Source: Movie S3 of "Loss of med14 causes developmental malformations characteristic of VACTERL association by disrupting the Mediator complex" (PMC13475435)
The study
The authors use zebrafish carrying a 17-bp deletion in med14 (med14Δ17, no Med14 protein detected), together with mice and a patient's family, to ask what this Mediator complex subunit does in organ formation. In one set of experiments, mutant embryos are injected at the one- or two-cell stage with mRNA for GFP, normal human MED14 or a human MED14 variant (I550V).

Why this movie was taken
It is the GFP control of that set; a med14 mutant expressing GFP is filmed in a test of cloaca function. In this assay, fluorescent rhodamine dextran is injected into the anterior gut at about 112 hours post fertilization, and live embryos are imaged about 8 h later (about 5 days). Red is rhodamine dextran, marking the injected gut contents; grey appears to be transmitted light. No separate GFP channel is evident in the frames supplied. Single panel, no labels, clock or scale bar; 399 frames, with frame interval and pixel size not stated.

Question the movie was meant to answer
What happens to the dextran in the gut over time in this control embryo, and does any leave the body through the cloaca?

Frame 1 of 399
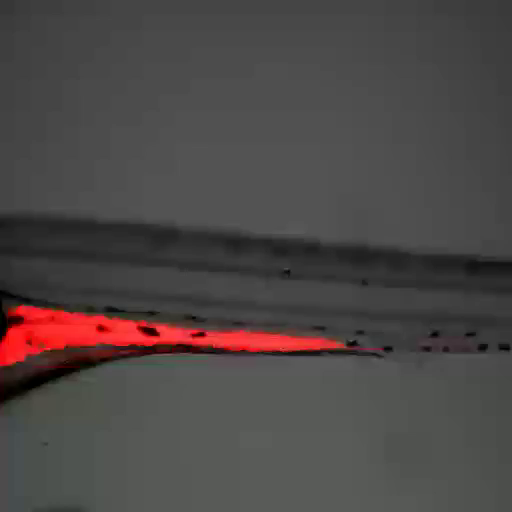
The hindgut of this 5-day med14 mutant is loaded with rhodamine dextran about 8 h after injection into the anterior gut, so the tracer has already travelled down the intestine. The larva lies side-on, with muscle and notochord above the gut and the tail beyond it. In zebrafish of this age, smooth muscle under enteric neuron control normally drives waves of contraction that push contents backward, and the gut empties through the cloaca, where the hindgut and pronephric ducts reach the outside. Passage therefore needs both propulsion and an open outlet. Med14 is a core subunit of Mediator, which links transcription factors to RNA polymerase II; GFP mRNA should not replace it, so the movie tests how the outlet performs without Med14.

At the start, dextran fills a lumen that is wide toward the head and tapers to a thin point near the ventral fin fold, where the cloaca should lie. No plume or pellet appears in the water below, so no release is visible yet. This could mean a closed outlet, weak motility or simply a pause between expulsions. A faint signal in the tail beyond the gut, among the pigment cells, is probably background or a little dextran that has escaped into tissue or vessels.

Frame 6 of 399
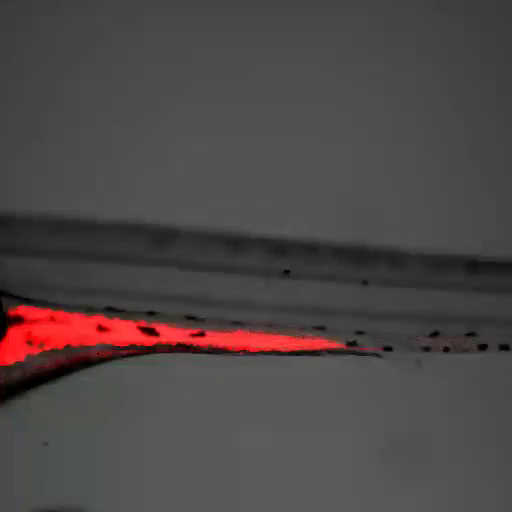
The hindgut holds its dextran without moving it over these few frames: the lumen keeps its width, the tapered tip stays at the same place beside the pigment cells near the presumed cloaca, and no tracer appears in the water. The pigment cells over the gut also hold position, so neither the gut wall nor the body visibly shifts. The crisper grain along the ventral gut edge is the video resolving detail, not dextran seeping into the wall.

This says little yet about the outlet. In wild-type larvae of this age, contraction waves are typically spaced tens of seconds or more apart, so a short stretch could simply fall between them, and the frame interval is unknown. The dextran signal is also nearly uniform, probably close to saturation, so gentle mixing inside the lumen could go unseen. Pressure against a closed cloaca and a resting gut with an open one would look alike here; a contraction reaching the tip would help separate them.

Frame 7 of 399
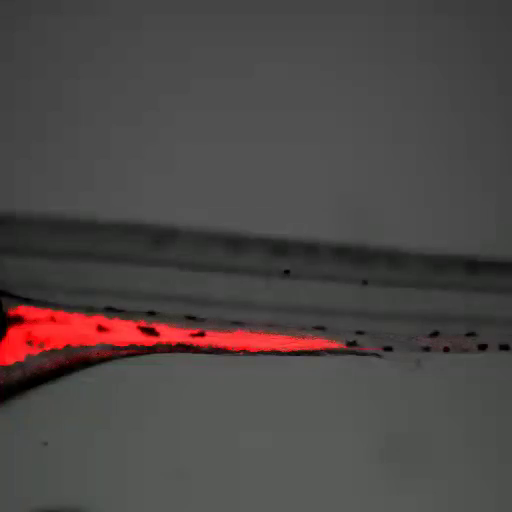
The mutant hindgut stays at rest across this single-frame step. The dextran column keeps the same outline from its wide anterior part to its thin posterior tip, no constriction indents the wall, the overlying pigment cells stay put, and no tracer enters the water. One frame without movement shows only that no contraction or expulsion was under way at this moment. It does not tell us whether the cloaca is closed or the gut muscle is simply between waves.

The dextran still ends in a sharp edge along the ventral side of the lumen, with only faint signal in the tissue beneath. That fits a gut epithelium that is largely holding the tracer in, although glow from the very bright lumen could account for the faint signal, so a small leak cannot be excluded.

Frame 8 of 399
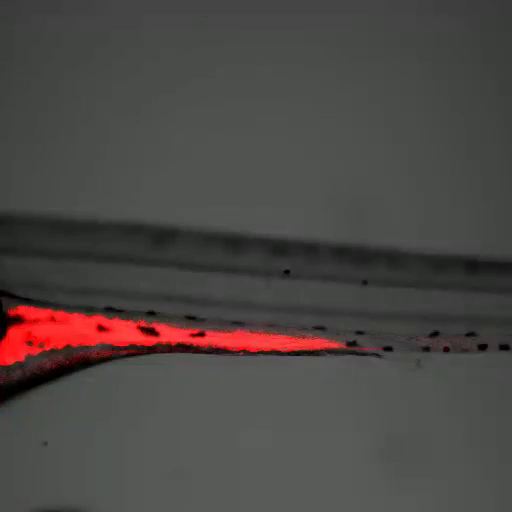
The mutant hindgut is still at rest: over this one-frame step its wall neither narrows nor bulges, the dextran column keeps its taper and its thin tip near the presumed cloaca, and the water stays free of tracer. The pigment cells over the gut serve as natural landmarks, and they hold their spacing, so neither a local squeeze nor a body twitch is visible at this moment.

The retained dextran shows only that nothing was expelled over this interval. A blocked outlet and a gut between contractions both remain possible, and a wave pushing on the tip would be the more telling test.

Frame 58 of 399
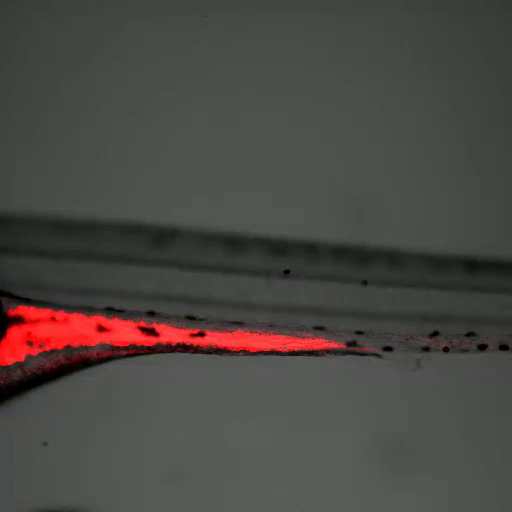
The mutant hindgut keeps its load through this much longer stretch, about 50 frames, with no sign of propulsion or emptying. The dextran column neither shortens nor thins, its narrow tip stays at the same place near the presumed cloaca, and no tracer enters the water. The scalloped ventral border of the lumen, probably the folded gut epithelium, also keeps its pattern, whereas a passing contraction should flatten or shift those folds.

No frame in this stretch shows a travelling squeeze, so a wave that came and relaxed could have been missed only if it was shorter than one frame interval. The longer stillness makes a simple pause somewhat less likely, but without the frame interval it cannot be ruled out. Weak or absent motility now deserves as much attention as a closed cloaca: retention without visible pushing does not test whether the outlet can open. Anaesthetic, if used, could also quiet the gut muscle.

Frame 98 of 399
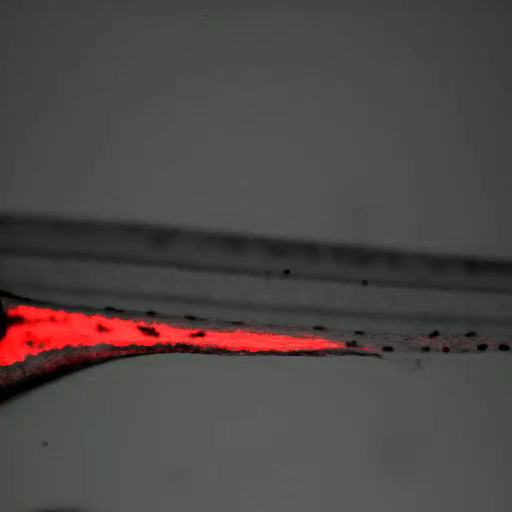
The mutant hindgut goes on retaining its dextran without visible peristalsis. Through these 40 frames the lumen shows no travelling constriction, the folded ventral border and overlying pigment cells keep their places, and no tracer reaches the water. Small differences in the faint signal at the thin tip are no larger than its usual fluctuation, so they are not evidence of tracer advancing into the cloaca.

The shape of the load does not settle the cause. The gut narrows smoothly toward the outlet instead of ballooning just in front of it, so contractions are not visibly packing fluid into the terminal segment. The wide anterior lumen, however, could itself be fluid backed up behind a distal block. In other zebrafish work, larvae with an unopened cloaca developed a dilated distal intestine while their peristalsis continued (PMC7426641). What is missing here is that visible peristalsis, so a closed outlet alone does not explain the quiet wall. Retention is clear so far, but its cause is not.

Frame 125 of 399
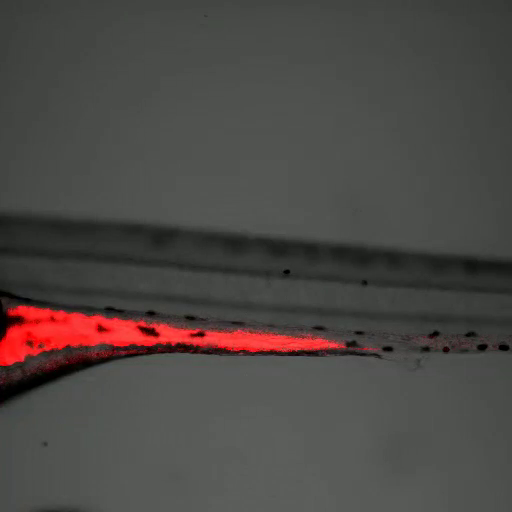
The mutant hindgut still neither pushes nor empties. Across these 27 frames the dextran column keeps its width, folded border and thin tip near the presumed cloaca in every frame, and the water below stays free of tracer.

The gut wall also seems to be holding the tracer in: the faint signal in the tissue beneath the lumen does not build up or spread, which favours a stable background, or glow from the lumen, over an active leak. With no visible loss through either the wall or the outlet, the load remains essentially constant. This strengthens the case for retention during filming, but the outlet has still not been seen under a visible push, so a closed cloaca and a quiet gut muscle remain unseparated. Nor can the movie tell how much dextran, if any, left during the roughly 8 h before filming.

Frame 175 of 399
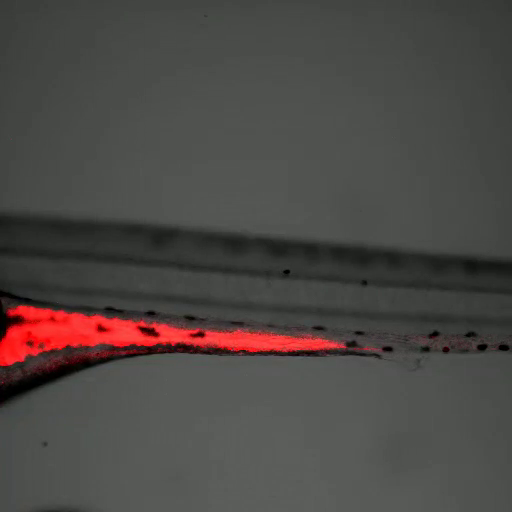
The mutant hindgut holds its dextran through another 50 frames without visible propulsion or release. The lumen keeps its width and folded ventral border, the overlying pigment cells stay in place, and slight changes in the weak signal beneath the gut come and go like noise, so no leak is building up.

The terminal gut deserves a closer look. A faint thread of signal continues past the bright tip to a pigment cell and is probably dextran in a very narrow terminal lumen. Beyond it, pale unpigmented tissue slopes ventrally to a small hooked edge. This is probably the end of the cloaca itself: in the wild-type movie of this study, dextran leaves through tissue with the same form and place. Here that last segment carries no clear dextran.

The thread becomes slightly brighter late in the interval, and a trace of signal appears at the far side of the pigment cell. This may be very slow seepage into the terminal lumen, though a small focus change could contribute. It is not a propelled bolus, and nothing reaches the hooked edge. A closed outlet, or a collapsed opening that nothing is pushing against, would both hold the fluid here.

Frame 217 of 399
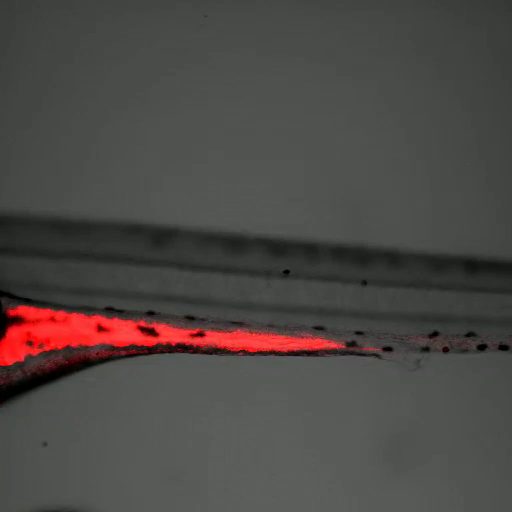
The mutant hindgut keeps its dextran through another 42 frames, now past the middle of the movie, with no visible propulsion or release. The wide anterior lumen neither fills nor drains and its folded ventral border stays in place. The faint thread past the tip changes little, but the trace of signal beyond the pigment cell is a little clearer and patchy. If it is dextran, it is creeping into the narrow terminal lumen rather than being driven there, and none of it reaches the vent edge or the water.

The steady anterior lumen adds that no bulk flow is visible in either direction: the gut is not visibly receiving more dextran from upstream, nor is fluid shifting back toward the head, as might happen if a contraction met a blocked outlet. Mixing within the nearly saturated signal could still be hidden. The trunk is equally still, so anaesthesia or mounting may be quieting the animal, although neither is stated. Retention is well supported, but a closed cloaca remains an inference, because the outlet has not been seen under a push.

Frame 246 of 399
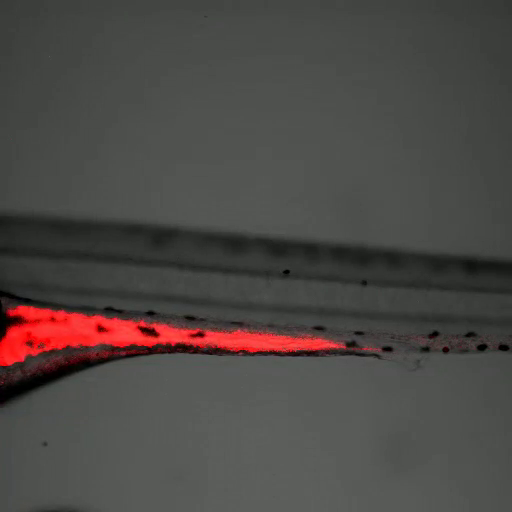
The mutant hindgut still retains its dextran over these 29 frames. No constriction travels along the wall, the folded ventral border keeps its pattern, and the water gains no tracer. The thread past the tip brightens by about a tenth, in keeping with very slow entry of dextran into the terminal lumen, but the signal beyond the pigment cell does not gain and the vent edge stays unlabelled. A closed cloaca and a gut that is not pushing remain unseparated.

The faint signal in the tail also helps judge whether tracer is escaping. One small, rounded spot among the pigment cells behind the presumed cloaca stays fixed, and the weak signal around it does not spread backward from the gut. Such a stationary spot is more likely a cell that has taken up tracer, or one that is naturally fluorescent, than dextran moving in blood or leaving the outlet. The wild-type movie of this study shows many rounded fluorescent spots in the same tissue, so it is not peculiar to the mutant and should not be counted as expulsion.

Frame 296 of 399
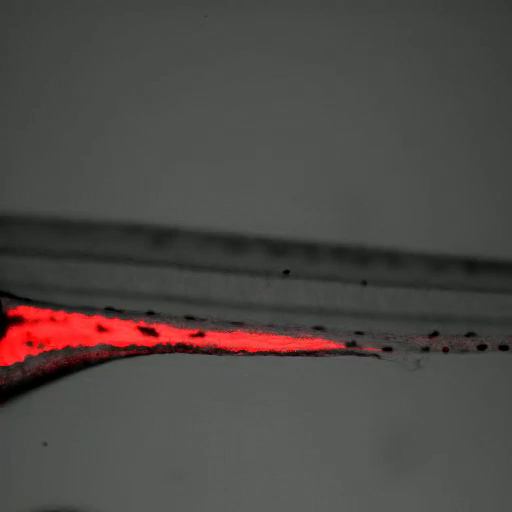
The mutant hindgut continues to hold its dextran without visible pushing or emptying across these 50 frames. The lumen keeps its width and folded ventral border, the pigment cells stay in register with the gut wall, and no tracer reaches the water. The thread past the tip brightens and dims within the interval but ends about as strong as it began, and the faint signal beyond the pigment cell gains nothing, so dextran is not visibly advancing toward the vent edge.

About three quarters of the movie has now passed without propulsion or release, so retention during filming is consistent, whatever its cause. Loss of Med14 could plausibly disturb formation of the outlet, differentiation of gut muscle or enteric neurons, or both. This control alone cannot separate those. In this study's movie of a mutant given normal MED14 mRNA, dextran repeatedly fills the terminal gut and bulges from the vent, so emptying can be restored. Assigning the defect to the cloaca would still require seeing the mutant gut push or examining the opening directly.

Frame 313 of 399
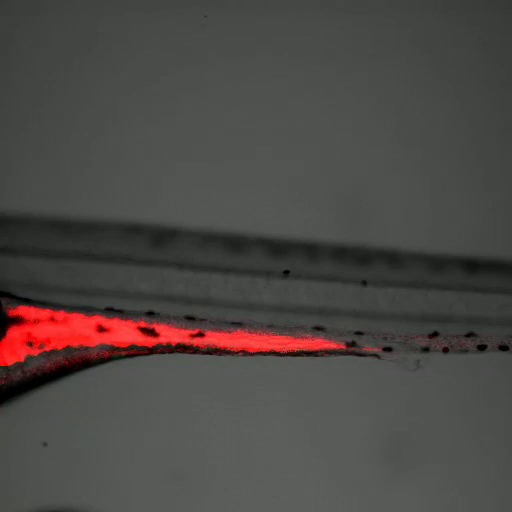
The mutant hindgut holds its dextran across these 17 frames, with no visible propulsion or release. Neighbouring folds along the ventral border keep their spacing, so the wall is neither shortening lengthwise nor squeezing inward, the two movements gut muscle would produce. The thread past the tip brightens slightly, and a faint streak now runs just under the pigment cell and past it, toward the vent. This may be dextran seeping along a very narrow terminal lumen, but it fades out before the vent edge and no tracer reaches the water.

The dark patches within the dextran column also stay fixed to the body. They are most likely pigment cells lying over the gut and blocking its light, not clumps carried in the fluid, so their stillness reports a quiet body wall and does not show that the contents themselves are motionless. Slow mixing inside the lumen remains untested. What the movie supports is still retention without visible pushing, which leaves a closed cloaca and weak motility both possible.

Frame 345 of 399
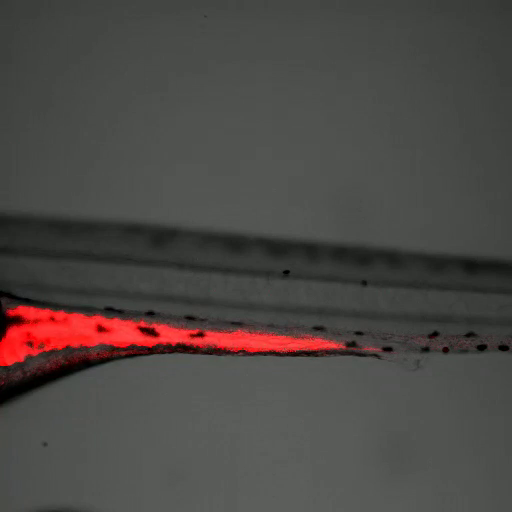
The mutant gut retains its dextran through these 32 frames, with no visible contraction or release. The lumen keeps its width and folded border. The faint streak past the pigment cell persists and becomes slightly more continuous, but it stops short of the vent edge, and no tracer enters the water.

The constant outline also says something about fluid balance. Gut epithelium can absorb or secrete fluid, but here the lumen neither shrinks nor swells, so any net exchange is too small or slow to see over this interval. In other zebrafish work, specialised enterocytes of the posterior mid-intestine take up luminal dextran within 2 h of gavage (PMC9464190). The weak signal beneath the lumen could include such uptake, but it only fluctuates without building up, so this remains a guess. The earlier notes call the whole loaded segment hindgut, but its wide anterior part could include posterior mid-intestine. Retention stands, and its cause remains unresolved.

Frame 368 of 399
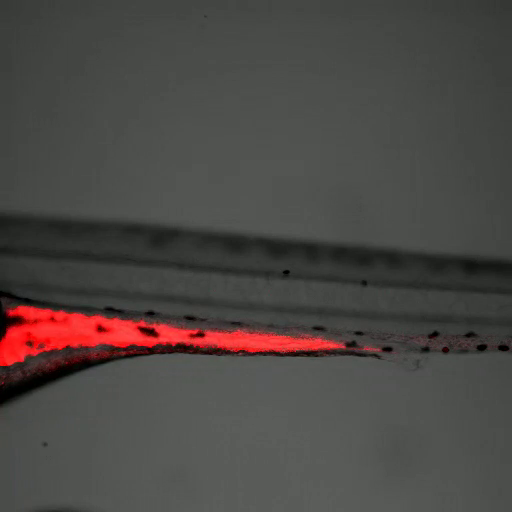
The mutant gut still holds its dextran across these 23 frames, with no visible contraction or release. The lumen keeps its width and folded border and the weak signal beneath it only fluctuates. The thread past the tip brightens by about a tenth, and its faint continuation beyond the pigment cell strengthens a little, still without reaching the vent edge or the water. Such a slow gain with no wall movement looks like seepage, not propulsion.

The dextran reports only one of the cloaca's two inputs. The pronephric ducts also open there, and in other zebrafish work malformed cloacae went with dilated pronephric ducts, attributed to backed-up urine (PMC7426641). A dilated duct beside this quiet gut would therefore point to a closed cloaca without needing a gut contraction. No obvious fluid-filled swelling appears above the terminal gut, but the ducts are unlabelled and cannot be clearly resolved here, so this does not count against a blockage. Retention during filming remains the firm finding, and its cause is still open.

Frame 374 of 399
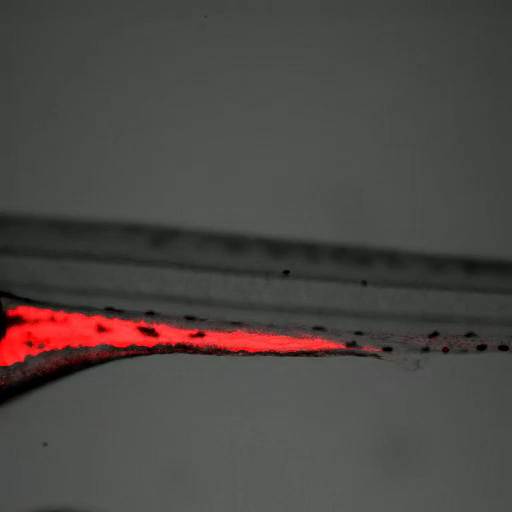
The mutant gut is still neither pushing nor emptying. Over these six consecutive frames, its wall keeps the same width and folds in each one, so no brief squeeze came and went between the two ends of the interval, at least none slower than the frame interval. The thread and its faint continuation past the pigment cell hold steady, and no dextran reaches the vent edge or the water.

The pale, hooked tissue that probably forms the vent also stays still. In the wild-type movie of this study the matching tissue fills with dextran as each pulse passes out. Here it neither fills nor opens visibly, so there is no sign of outflow, including any flow of unlabelled urine strong enough to part the edges. This is weak evidence, because a slow flow through a narrow opening could pass unnoticed. Retention still holds, without separating a closed cloaca from a quiet gut.

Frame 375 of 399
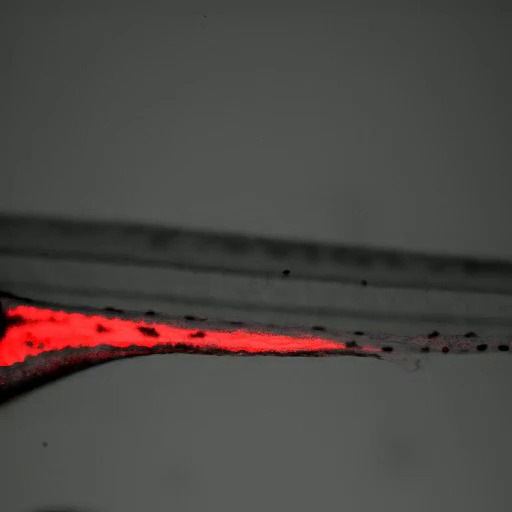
The mutant gut does not visibly change over this single-frame step. Its dorsal and ventral borders keep the same distance apart along the whole dextran column. Contraction of the circular muscle would bring these two walls together, so none is visible at this moment. The thread and its faint continuation past the pigment cell are unchanged, and no dextran reaches the vent edge or the water. Slight differences in grain within the weak signal beneath the lumen are no larger than the earlier flicker, so they are not evidence of leakage or uptake.

One more quiet frame extends the record of retention without adding a test of the outlet. A closed cloaca and a gut that is not pushing both still fit.

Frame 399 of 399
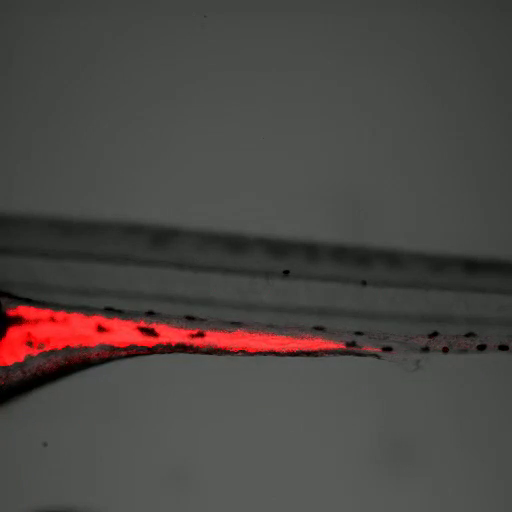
The med14 mutant gut ends the movie as it began, loaded with dextran and showing neither propulsion nor release. Over these last 24 frames the lumen keeps its width and folded border, and the thread past the tip dims and recovers. The thread is now about half again as bright as near the start, and a faint streak continues past the pigment cell where it first ended. Dextran has probably seeped a little farther along the terminal lumen, though a slow focus change could contribute. It still stops short of the vent edge, and no tracer reaches the water.

For the question asked, dextran has reached the terminal gut but none visibly leaves through the cloaca during filming. In this study's wild-type movie, contractions run along the gut and dextran leaves in repeated pulses; in the MED14-injected mutant, dextran repeatedly fills the vent. Here GFP mRNA gives no sign of restoring either pushing or emptying. A closed or very narrow outlet fits the retention, but larvae with an unopened cloaca in other work kept their peristalsis (PMC7426641). The quiet wall therefore suggests that weak motility may contribute too. Seeing the opening itself would locate the defect.

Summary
In zebrafish larvae, gut muscle under enteric neuron control normally pushes contents backward and out through the cloaca, the shared outlet of hindgut and pronephric ducts. Emptying therefore needs both propulsion and an open outlet. Here a roughly 5-day med14 mutant expressing GFP carries rhodamine dextran injected into the anterior gut about 8 h earlier. At frame 1 the tracer had already reached the terminal gut, so some backward transport, by injection pressure, flow or motility, came before filming.

From frame 1 to frame 399 the gut kept this load. Its lumen stayed wide anteriorly and tapered to a thin thread near the cloaca. In no frame did a constriction travel along the wall; the ventral folds and overlying pigment cells held position, and no dextran entered the water. The one slow change was at the end of the gut: the thread became about half again as bright, and from roughly frame 170 a faint signal appeared beyond the pigment cell where it had ended. This may be seepage into the terminal lumen. It did not reach the pale, hooked tissue that probably forms the vent. Real time is unknown because the frame interval is not stated.

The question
The dextran stays in the gut, and none visibly leaves through the cloaca. Frames 58, 217, 345 and 399 show the same loaded lumen, an unlabelled vent edge and tracer-free water. The comparison movies of this study show what emptying looks like: in wild type, contractions run along the gut and dextran leaves the vent in repeated pulses, and in a mutant given normal MED14, dextran repeatedly fills the terminal gut and bulges from the vent. GFP mRNA shows neither. This movie still only partly tests cloaca function, because a closed or very narrow outlet and a gut that is not pushing would both retain the tracer. Loss before filming cannot be excluded.

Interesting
First, the gut wall shows no visible contraction, unlike wild type. In other zebrafish work, larvae with an unopened cloaca kept normal peristalsis (PMC7426641), so a blocked outlet alone may not explain this stillness. Med14 loss might impair smooth muscle or enteric neurons as well. I am confident of the stillness, but unsure of its cause; anaesthesia or long-standing distension could contribute. Timed imaging without anaesthetic, staining for muscle and neurons, and gentle pressure on the gut could separate weak motility from blockage.

Second, dextran continues as a thin thread that slowly strengthens and creeps toward the vent without reaching it. This could be a narrow terminal lumen ending blindly, or an open but collapsed channel. I am moderately sure the gain is real, since the nearby pigment cells stay equally sharp, but a small focus change in the thread's own plane cannot be excluded. Longer filming, confocal sections with epithelial and lumen markers, or dye introduced from outside could test this.

Third, weak signal lies beneath the lumen, and a fixed round spot sits among the tail pigment cells. These might reflect uptake by gut cells and a scavenger cell, or autofluorescence and glow. Wild type has many such spots in the tail, so they are not a mutant feature. Confidence is low. Uninjected larvae and enterocyte, macrophage or endothelial reporters would distinguish these.

